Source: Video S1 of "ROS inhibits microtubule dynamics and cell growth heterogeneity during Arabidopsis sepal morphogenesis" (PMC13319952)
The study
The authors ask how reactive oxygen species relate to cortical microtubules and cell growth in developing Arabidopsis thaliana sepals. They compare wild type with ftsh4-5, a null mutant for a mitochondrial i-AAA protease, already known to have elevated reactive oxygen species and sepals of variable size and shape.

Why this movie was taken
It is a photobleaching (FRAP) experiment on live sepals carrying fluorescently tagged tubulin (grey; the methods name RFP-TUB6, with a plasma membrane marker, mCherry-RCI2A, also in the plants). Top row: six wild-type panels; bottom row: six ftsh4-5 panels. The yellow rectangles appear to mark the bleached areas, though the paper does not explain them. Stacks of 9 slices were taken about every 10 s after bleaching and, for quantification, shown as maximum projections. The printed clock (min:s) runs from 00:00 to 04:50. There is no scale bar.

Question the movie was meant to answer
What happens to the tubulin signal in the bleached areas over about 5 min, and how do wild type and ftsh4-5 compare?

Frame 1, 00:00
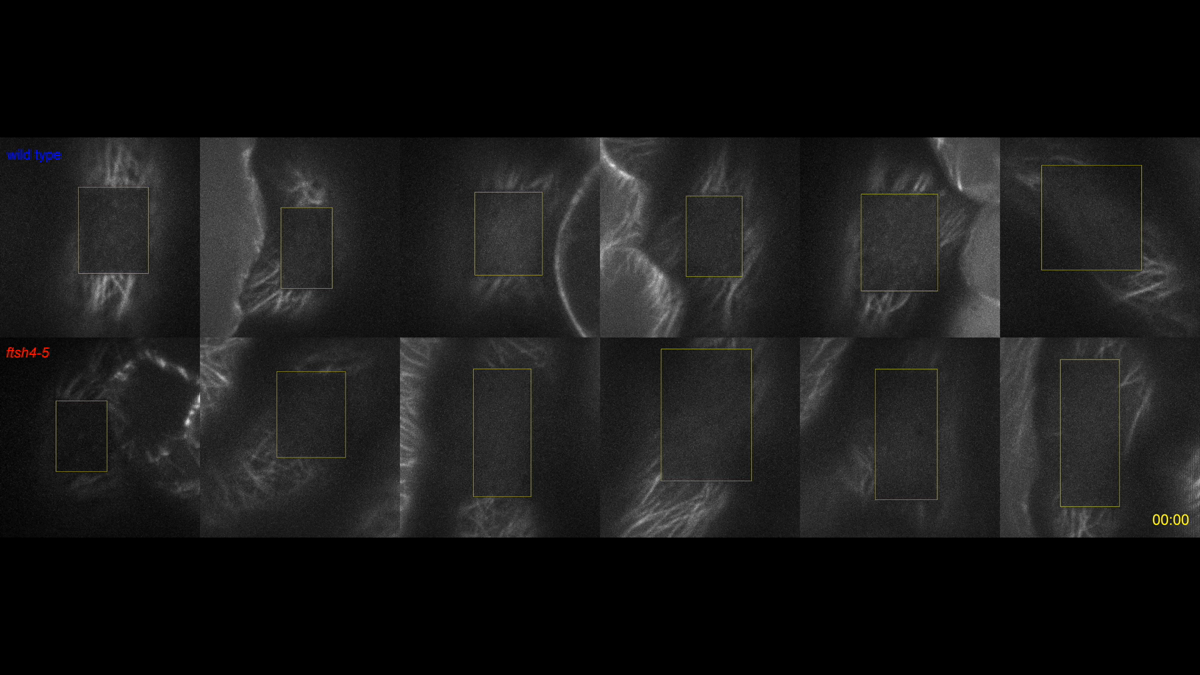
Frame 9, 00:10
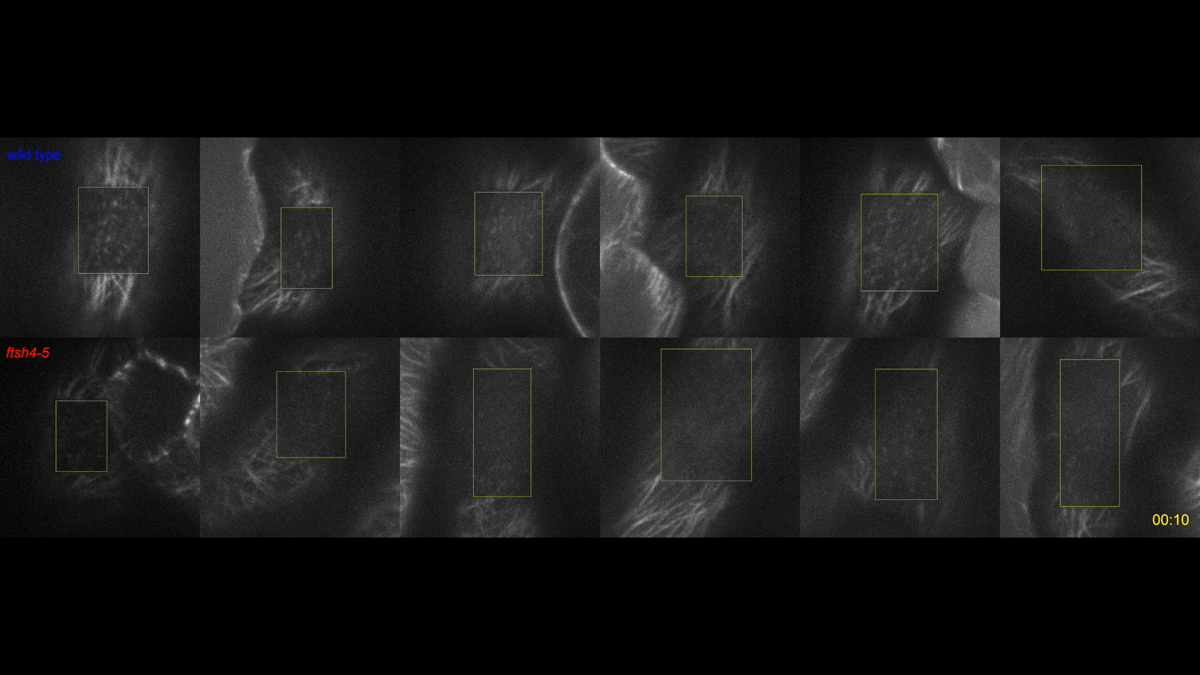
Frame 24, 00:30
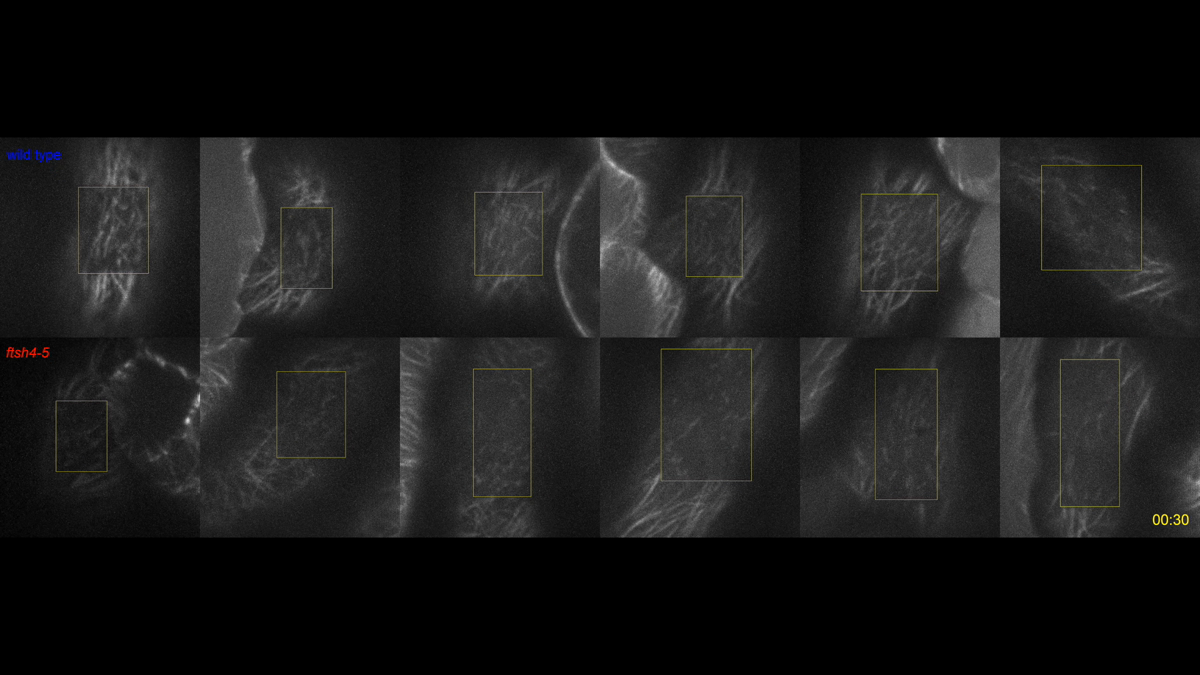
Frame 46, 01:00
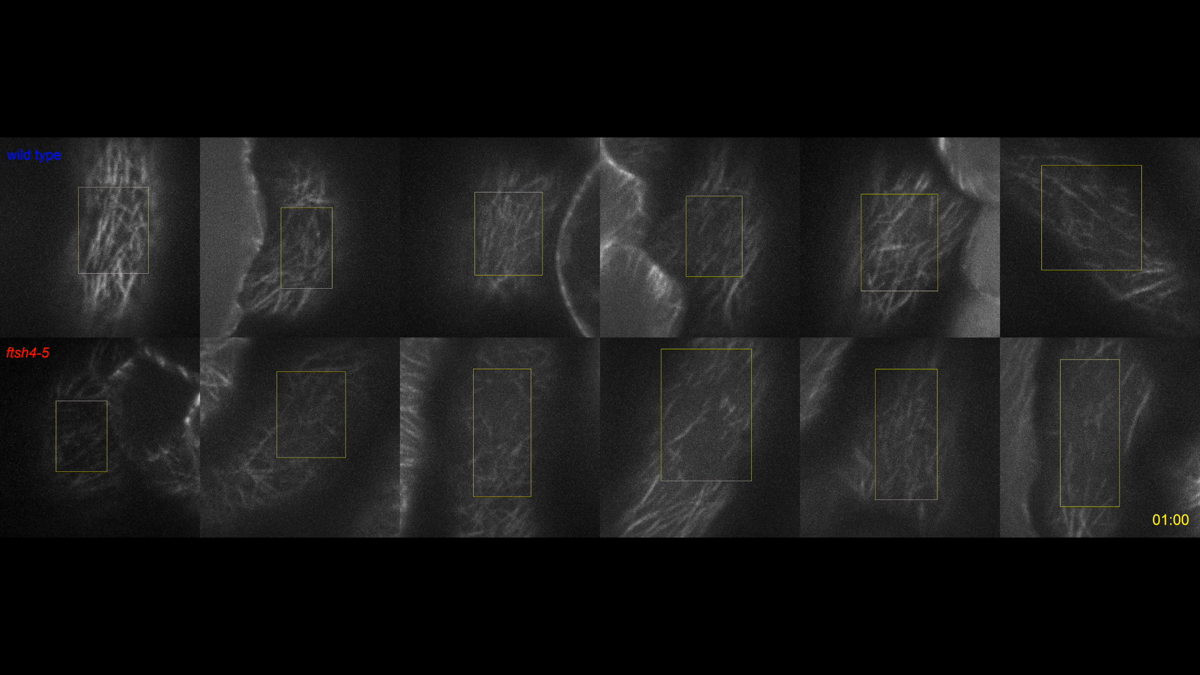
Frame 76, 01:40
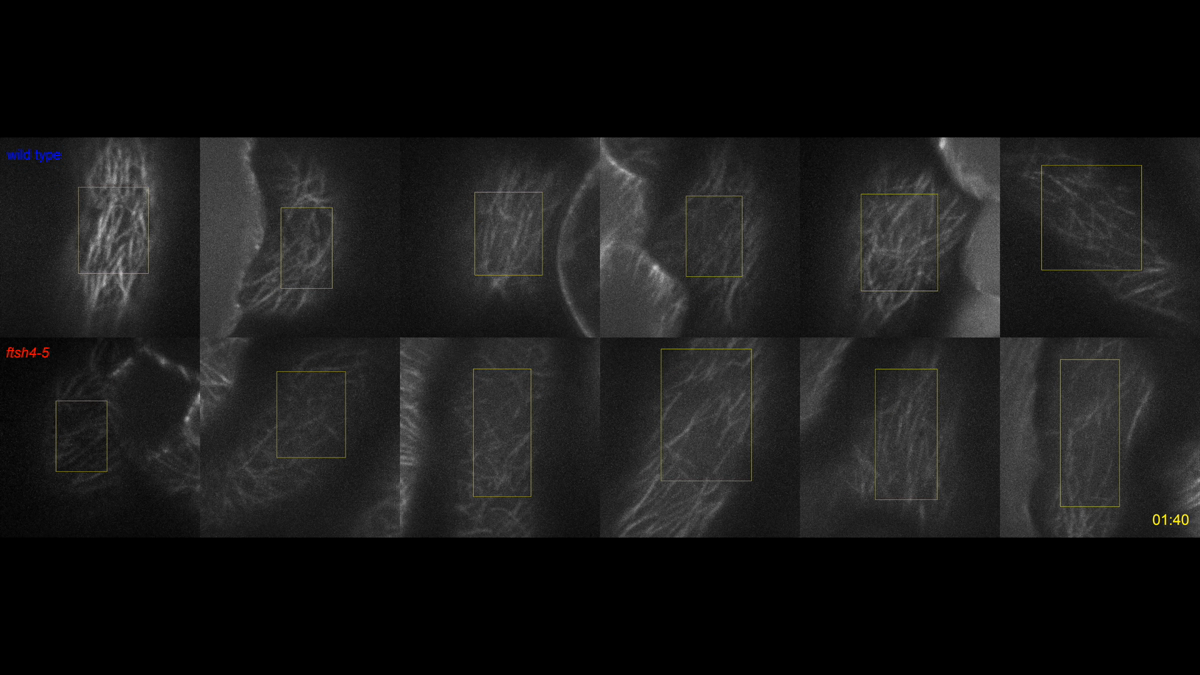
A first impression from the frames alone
A microtubule crossing persists for most of the movie, then becomes one bright bar. Frames: V- or X-shaped strands are present here at 00:00. A similar crossing is recognisable at most later times, while strands inside the box are replaced and rearranged. Between about 04:20 and 04:40 one arm fades and the other brightens into a bar. Established: crossovers can be severed, and shallow encounters can zipper into bundles. Inference: the junction may be a protected or repeatedly renewed site that outlasts single microtubules until the arms merge. Successive different microtubules along the same tracks would look similar.

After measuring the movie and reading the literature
Y-shaped microtubule junction persists while its arms change
Just outside the bleached patch in one normal plant cell, a fork of microtubule strands stays in place for almost five minutes while its arms change; one arm then brightens and the other later fades, with no sign that the fading arm's signal went into the bright one.

The first reader noticed a microtubule crossing just below the bleached area of the first wild-type cell, lasting most of the movie and then becoming one bright bar. The site is real. A fork is visible in 30 of 30 time points, its frame-to-frame correlation is at least 0.90, and drift is at most about 1 px. This is one fork in one cell.

Two corrections follow. It is a three-armed Y: a ring around it shows a left arm, a right arm and a stem, with background where a crossing's fourth arm should be. Protection of a crossing from severing therefore has little to stand on. Also, the bar brightens mainly from 200 to 240 s, earlier than described. From 240 to 290 s the left arm loses 43.5 units while the right changes by -0.5, and their sum falls from 161 to 110. The first reader proposed that conserved signal would favour zippering and loss would favour shrinkage; the main fade meets the loss outcome. Before it, at 180-240 s, the left lost 14 and the right gained 20, so limited transfer then is not excluded.

The arms do change. Left-arm brightness shifts from one strand to a neighbour 7 px away during the first 110 s. I first read this as growth of a new microtubule out of the bleached zone. Fresh signal does appear on that track inside the box, but no ordered front was found, and a strand already lay at that position outside the box at 00:00. Direction of growth and complete replacement are thus unproven. The simplest account is ordinary turnover of neighbouring strands that meet at a shallow angle. Focus change at the curved cell end remains possible for the fading arm.

Is the fork unusually long-lived? The evidence is mixed but mostly ordinary. In its own panel 6 of 53 overlapping patches persist as well, yet among wild-type patches of similarly mixed direction 65 of 288 do, although 14 of these come from one panel. In the two 10 s movies, 39 of 338 wild-type and 217 of 437 ftsh4-5 patches stay similar over 180 s, edges included.

The paper uses this movie only for average recovery, in Figure S6A, and says bundling of individual microtubules could not be resolved. Shallow encounters that lead to bundling are established, as are dynamic microtubules within bundles. Growing-end imaging at 1-2 s, with single slices, would decide what happens at the fork.

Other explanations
1. Zippering of the arms into the bar (about 10%). For: arm angle near 40 deg; left -14 and right +20 over 180-240 s; left fit drifts 2-3 px right near the fork after 220 s; left centroid just below the box moves right 118.2 to 119.8 between 230 and 260 s. Against: it is back at 117.6-117.8 by 280-290 s; signal lost at 240-290 s does not appear on the right; the stem dims. Late left-right correlation is -0.74 but 0.18 after detrending, so there is no frame-scale trading.

2. Protected or reused junction (about 8%). For: the fork outlasts changes in its arms; a 40-60 deg Y could be a nucleation branch; in its own panel only 6 of 53 overlapping patches persist as well. Against: among wild-type low-coherence patches 65 of 288 persist as well at 290 s (14 of them from 16 in panel 3); a surviving lower segment would look the same. No fourth arm, so severing protection of a crossing is not needed.

3. Unrelated forks by chance. Opposed by consecutive correlation of at least 0.90. Final resemblance alone is weak: at 290 s 4 of 577 other patches match the template as well, at 180 s 33 of 577, and the same-panel 95th percentile at 290 s (0.83) exceeds the fork's 0.81.

4. Focus, drift, display (about 12% for the left fade). Drift is at most about 1 px and the right arm holds steady 8 px away. A local tilt out of the stack at the curved cell end cannot be excluded without slices. The static box line covers rows near 273; arm measurements avoid it.

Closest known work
Nearest: PMC4715342 (opened in passages): in Arabidopsis, encounters below about 40 deg lead to bundling, steeper ones to crossover or catastrophe. Same: shallow meeting of cortical microtubules and loss of strands. Differs: growing ends resolved; no 5 min fork in a sepal. Left as new: one example of a fork whose position outlasts changes in its arms.
PMC7290007 (opened): restates the 40 deg rule and MAP65 crosslinking.
PMC10095862 (opened): katanin severs at crossovers; MAP65-1 bundling inhibits katanin binding; SPIRAL2 suppresses minus-end loss and so lengthens crossover lifetime. Differs: true crossings.
PMC5443160 (opened): severing at crossovers in wild type, none in ktn1-2.
PMC3578873 (opened): in vitro, cross-linked microtubules stay dynamic within MAP65 bundles.
PMC8211667 (abstract only): katanin recruited to nucleation sites, relevant to a branch reading.
PMC13319952 (source, opened): persistent crisscrossed arrays in ftsh4-5, not this event.

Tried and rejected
Automatic box detection failed, so the patch test was repeated with hand-measured boxes. Registration including the drawn box gave false shifts to 4.6 px; box-free areas are used. A 33-patch null was replaced by 577 patches. The two-strand fit is unstable at 0 and 210 s and serves only as a rough check. My first draft said the left arm was replaced by growth from the box; the front test gave no ordered front and an earlier strand at the same x, so that claim was narrowed. mmc3/mmc4 patch counts include cell and panel edges, so the genotype difference is not offered as a finding. Searches found no report of this event.

